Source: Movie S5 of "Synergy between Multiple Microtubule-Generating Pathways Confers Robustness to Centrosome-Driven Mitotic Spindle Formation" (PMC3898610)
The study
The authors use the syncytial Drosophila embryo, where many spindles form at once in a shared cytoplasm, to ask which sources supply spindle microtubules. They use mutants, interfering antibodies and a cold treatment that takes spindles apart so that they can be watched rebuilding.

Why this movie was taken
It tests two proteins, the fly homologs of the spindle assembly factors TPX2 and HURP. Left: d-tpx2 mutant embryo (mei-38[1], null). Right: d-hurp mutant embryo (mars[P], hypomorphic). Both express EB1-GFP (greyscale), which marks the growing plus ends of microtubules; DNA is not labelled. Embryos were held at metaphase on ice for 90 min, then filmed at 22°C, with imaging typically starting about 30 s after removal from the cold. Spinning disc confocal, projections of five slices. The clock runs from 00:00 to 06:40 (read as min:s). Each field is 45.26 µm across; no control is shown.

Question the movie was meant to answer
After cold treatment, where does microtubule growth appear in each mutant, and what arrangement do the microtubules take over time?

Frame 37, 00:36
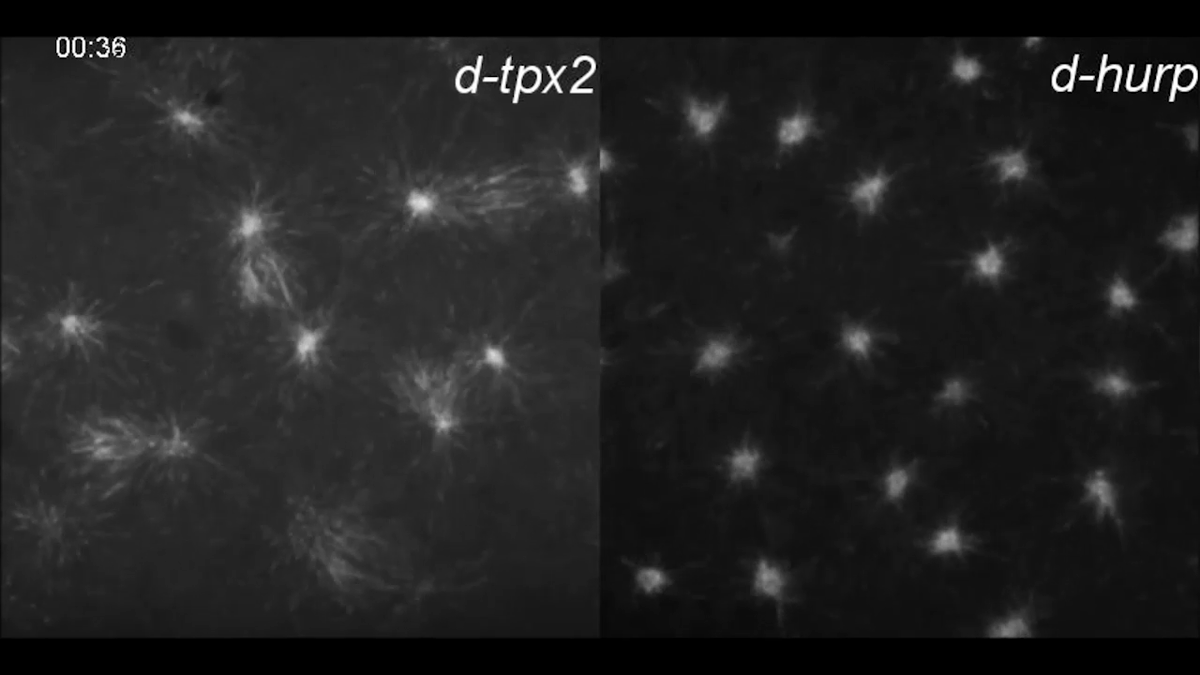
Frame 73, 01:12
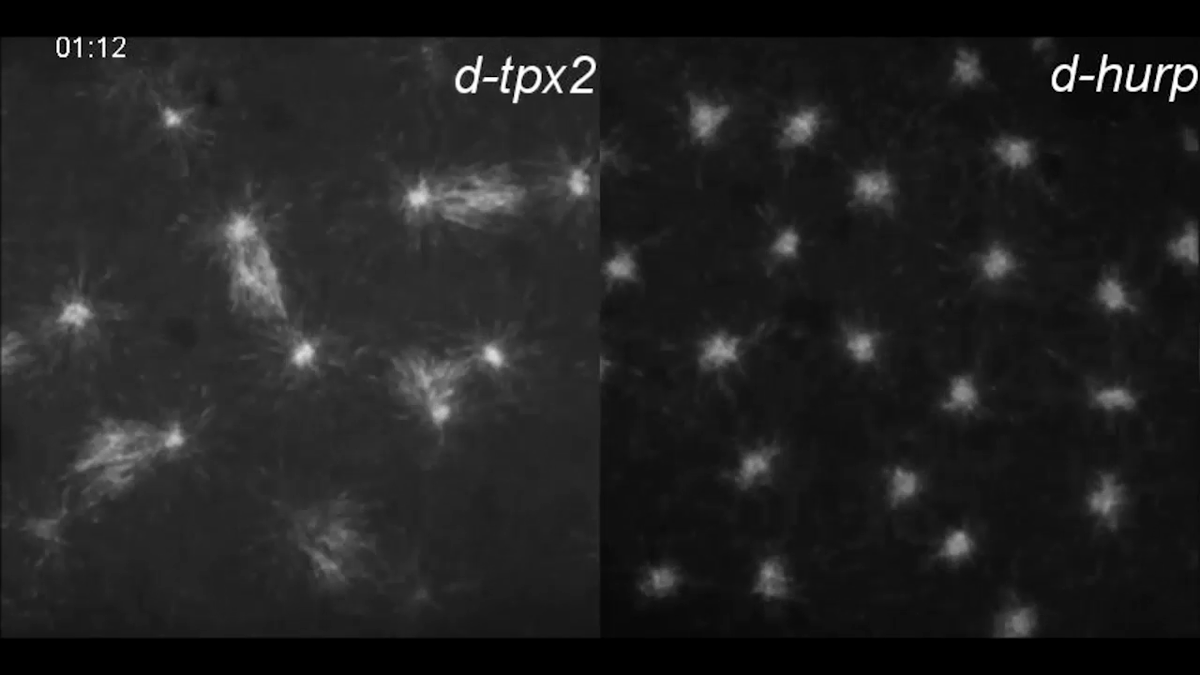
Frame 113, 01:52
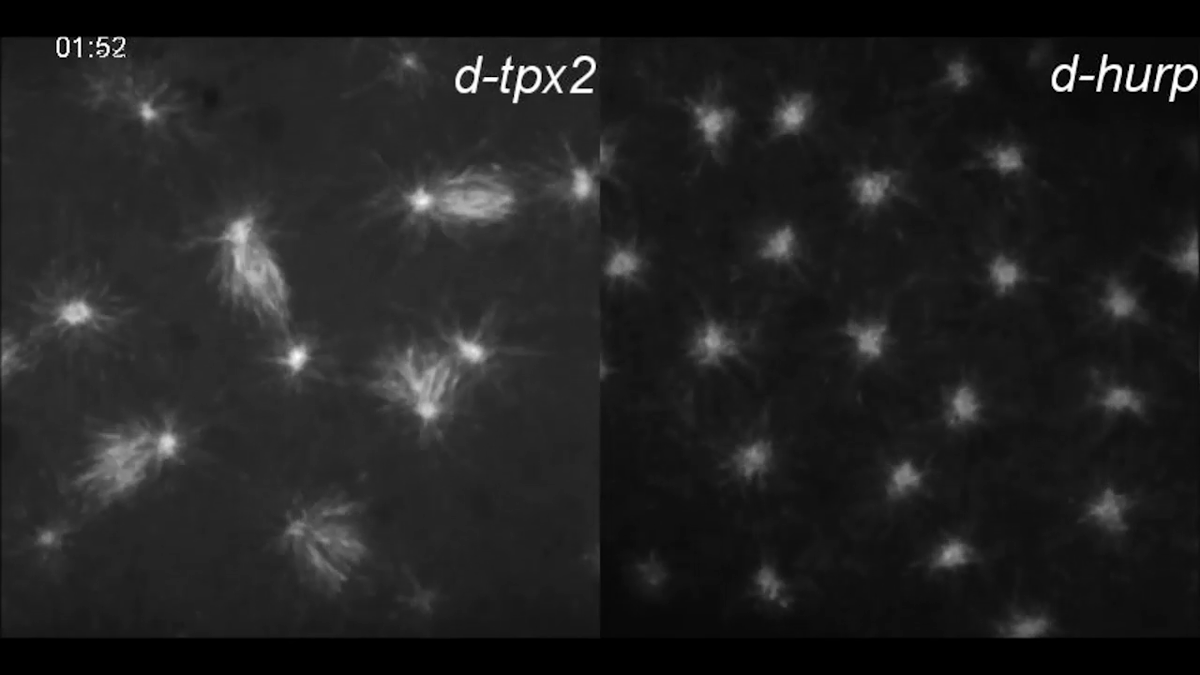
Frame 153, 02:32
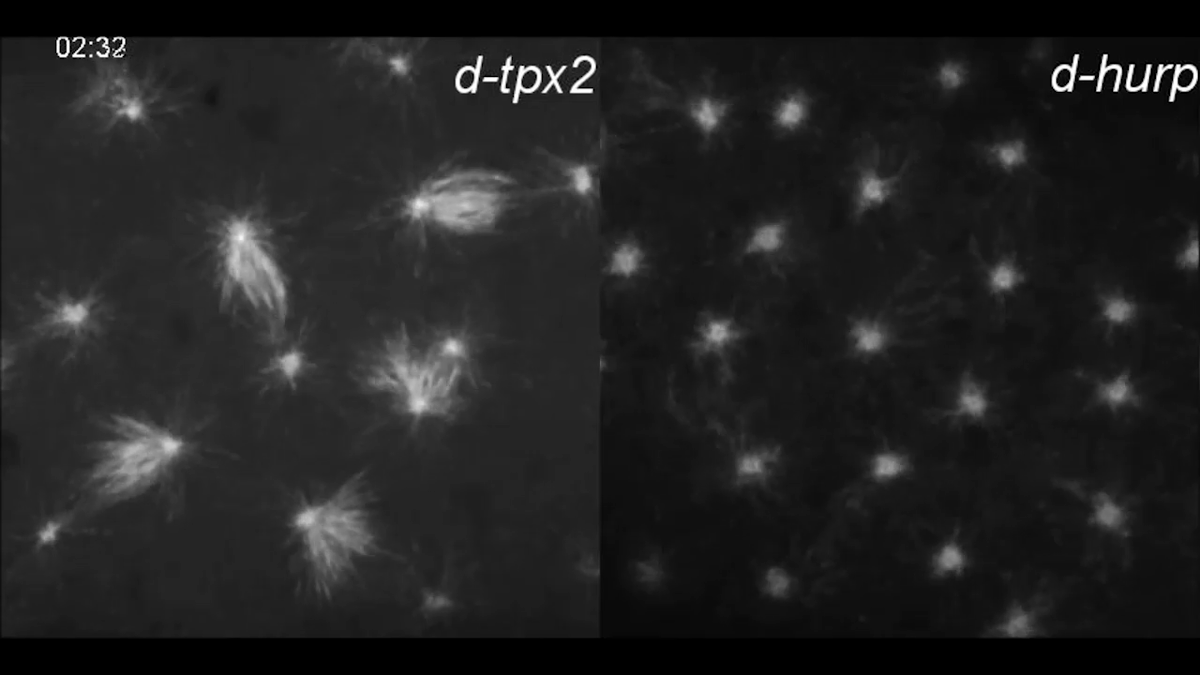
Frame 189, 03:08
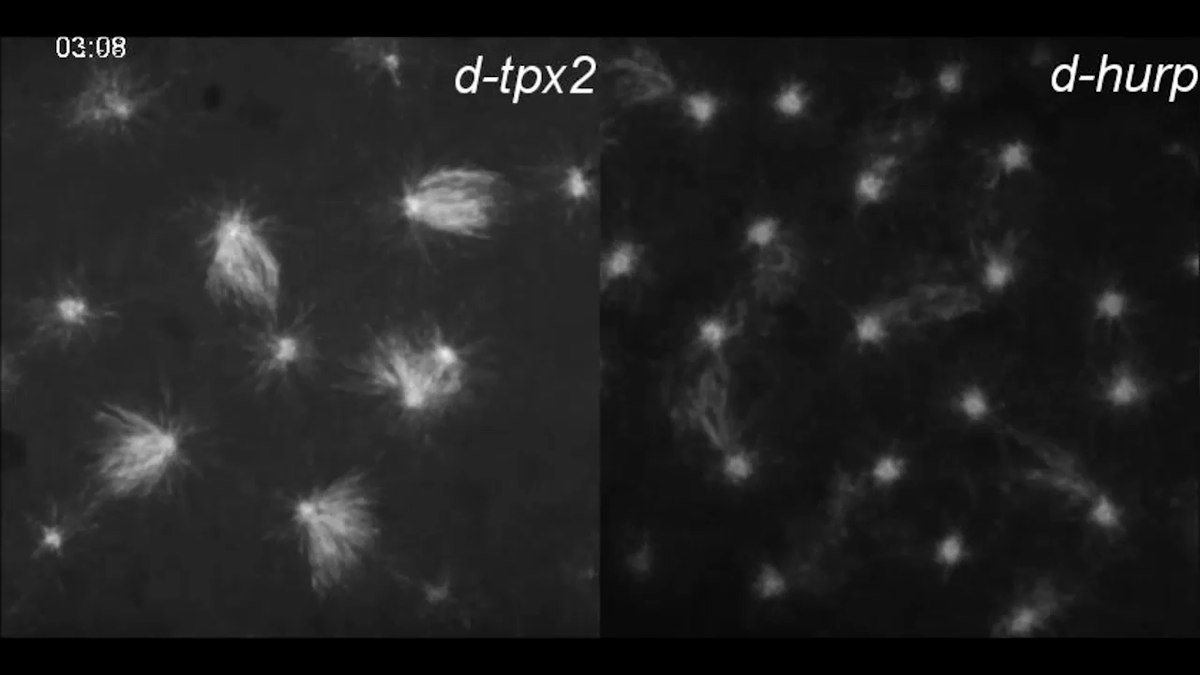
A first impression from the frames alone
Mid-gap bodies lose symmetry, sink into one centrosome and progress from lens to fan to part-radial array. Seen: EB1-rich bodies form between paired centrosomes, then merge with one of them while the free end rounds up or frays. The lower left body later spreads around its own pole. One-sidedness therefore develops over minutes rather than being present from the start. In the upper central pair the far centrosome is as bright as the near one early on, yet the body goes to the centrosome nearest the first patch, which hints that initial position, not aster strength, picks the winner. Inference: minus-end-directed gathering with too little antiparallel overlap or capture at the far side would reinforce a small initial offset. From other work, monopolar collapse follows loss of outward force or bridging, but this would be a route starting from a mid-gap body. It is one embryo without DNA label.

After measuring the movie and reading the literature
Rebuilding fly spindles slide onto one pole
In one fly embryo lacking the TPX2-like protein, three of three measured microtubule masses that formed between two centrosomes after cold moved toward one of them over 2-4 minutes; the paper already reports and pictures this outcome, and two masses in its embryo with antibody-weakened centrosomes did something similar later.

Two needed tests could not be done: no chromosomes or motors are labelled, so cause is untested, and the cold control ends at 230 s, so a late general collapse remains possible. A third, whether position or aster strength picks the winner, came out undecided.

After cold, fly embryo spindles rebuild partly from the inside out: microtubules grow around chromosomes and must then join both centrosomes. In the d-tpx2 embryo, 3 of 3 measured bodies became more one-sided; 2 of 3 began near the middle. The EB1 centroid moved from 0.47 to 0.36 (upper central), 0.46 to 0.29 (upper right) and 0.40 to 0.27 (lower left) of the pole gap between 24 and 240 s, while 3 of 3 controls were at 0.48-0.51 at 180 s. The outer edge moved toward the winning pole in 3 of 3, and away in the 2 controls that gave an edge. One control was uneven at 120 s and then evened out, so transient bias alone is normal. The proposed lens, fan, part-radial order fails: shapes differ among the five bodies, and one runs from fan to lens.

The winner's aster was also the brighter early in 4 of 4 one-sided pairs. In one pair the two were nearly tied by 40-60 s, which leaves the reader's idea open but unproven. Minus-end gathering and missing bridging are inference.

Five chosen cycling d-tpx2 spindles are symmetric; 7 of 8 chosen d-hurp pairs are near-symmetric after cold, though unmeasured exceptions exist. In the cold embryo with weakened centrosomes (S10 panel B), 2 of 2 measured bodies went from 0.45 at 200 s to about 0.35 at 360 s. One of them later returned to 0.45 as the poles closed in, the other was mildly biased throughout, and a third, scored late, showed no drift. This argues weakly that one-sided rebuilding is not unique to loss of D-TPX2.

The main finding is in the source paper. It says d-tpx2 chromosomal microtubules often meet the nearest centrosome without substantial contact to a second, calls the results monopolar or collapsed, and prints the sequence over 400 s in Fig 3F. Monopolar spindles after Mei-38 loss are also known elsewhere. What remains is measurement of three bodies, and a late slide of two bodies that I did not find mentioned; Fig 7B stops at 120 s. Figs 1, 2, 4-6 and the supplementary figure pages were not viewed. A longer control with labelled DNA would decide the lead.

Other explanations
1. Weak or unequal asters decide the side (about 0.2 alone; may contribute). For: winner brighter early in 4 of 4; weakened asters in S10 B give a similar outcome. Against: the upper central tie; controls with ratios of 1.03-1.18 stay bipolar (3 of 3). Aster ratios were not measured in S10 B.
2. Chromosomes already lie against one pole (about 0.15). Cannot be tested without a DNA label. For: lower left is biased from the start. Against: upper central and upper right start at 0.46-0.48.
3. Long cold arrest or phototoxicity (about 0.1). For: control ends at 230 s; S10 B slides only after 200 s. Against: at 180 s d-tpx2 is 0.32-0.37 and controls 0.48-0.51. Of 8 d-hurp pairs chosen by hand at 400 s, 7 are 0.46-0.52; the eighth is 0.44 with a quarter ratio of 0.44, close to the d-tpx2 range of 0.28-0.42. At least one further d-hurp body on a single visible pole was not measured, so d-hurp is mostly, not wholly, bipolar.
4. Focus, tilt, bleaching or scaling (below 0.05 for upper central and upper right, higher for lower left and lower middle): checks.

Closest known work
PMC3898610 (source, opened): nearest paper; same allele, assay, outcome, nearest-centrosome rule and time series. Left as new: only the numbers for three bodies and the unremarked late slide of two bodies in S10 B.
PMC9323100 (passages opened): mei-38 RNAi in S2 cells raises monopolar spindles; umbrella-shaped monopolar spindles during regrowth after colcemid. Different cells and treatment; the passages read do not describe a slide from mid-gap to one centrosome.
PMC3227607 (passages opened): cites monastral bipolar or monopolar spindles after Ssp1/Mei-38 knockdown and 17% monopolar meiotic spindles in the null; no embryo regrowth in the passages read.
PMC317275 (abstract in search only, not opened): chromatin-side assembly in fly spermatocytes.

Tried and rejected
Position versus aster strength: the two predictors coincide early in 4 of 4 pairs; near-tie later in 1. Common lens-fan-radial order: rejected, 1 of 5 bodies at most ends near-radial on one pole. Half-maximum edges before about 40 s, and most of control c3, were unusable. A check prints centroids in um (divided here by length), used hand-picked pairs, and its endpoint search gives milder d-tpx2 asymmetry than tracking. Top body of S10 B: pole out of focus until about 120 s, already one-sided when first scored (0.38 at 160 s), with no drift after that (0.38-0.42), so it does not support a slide.

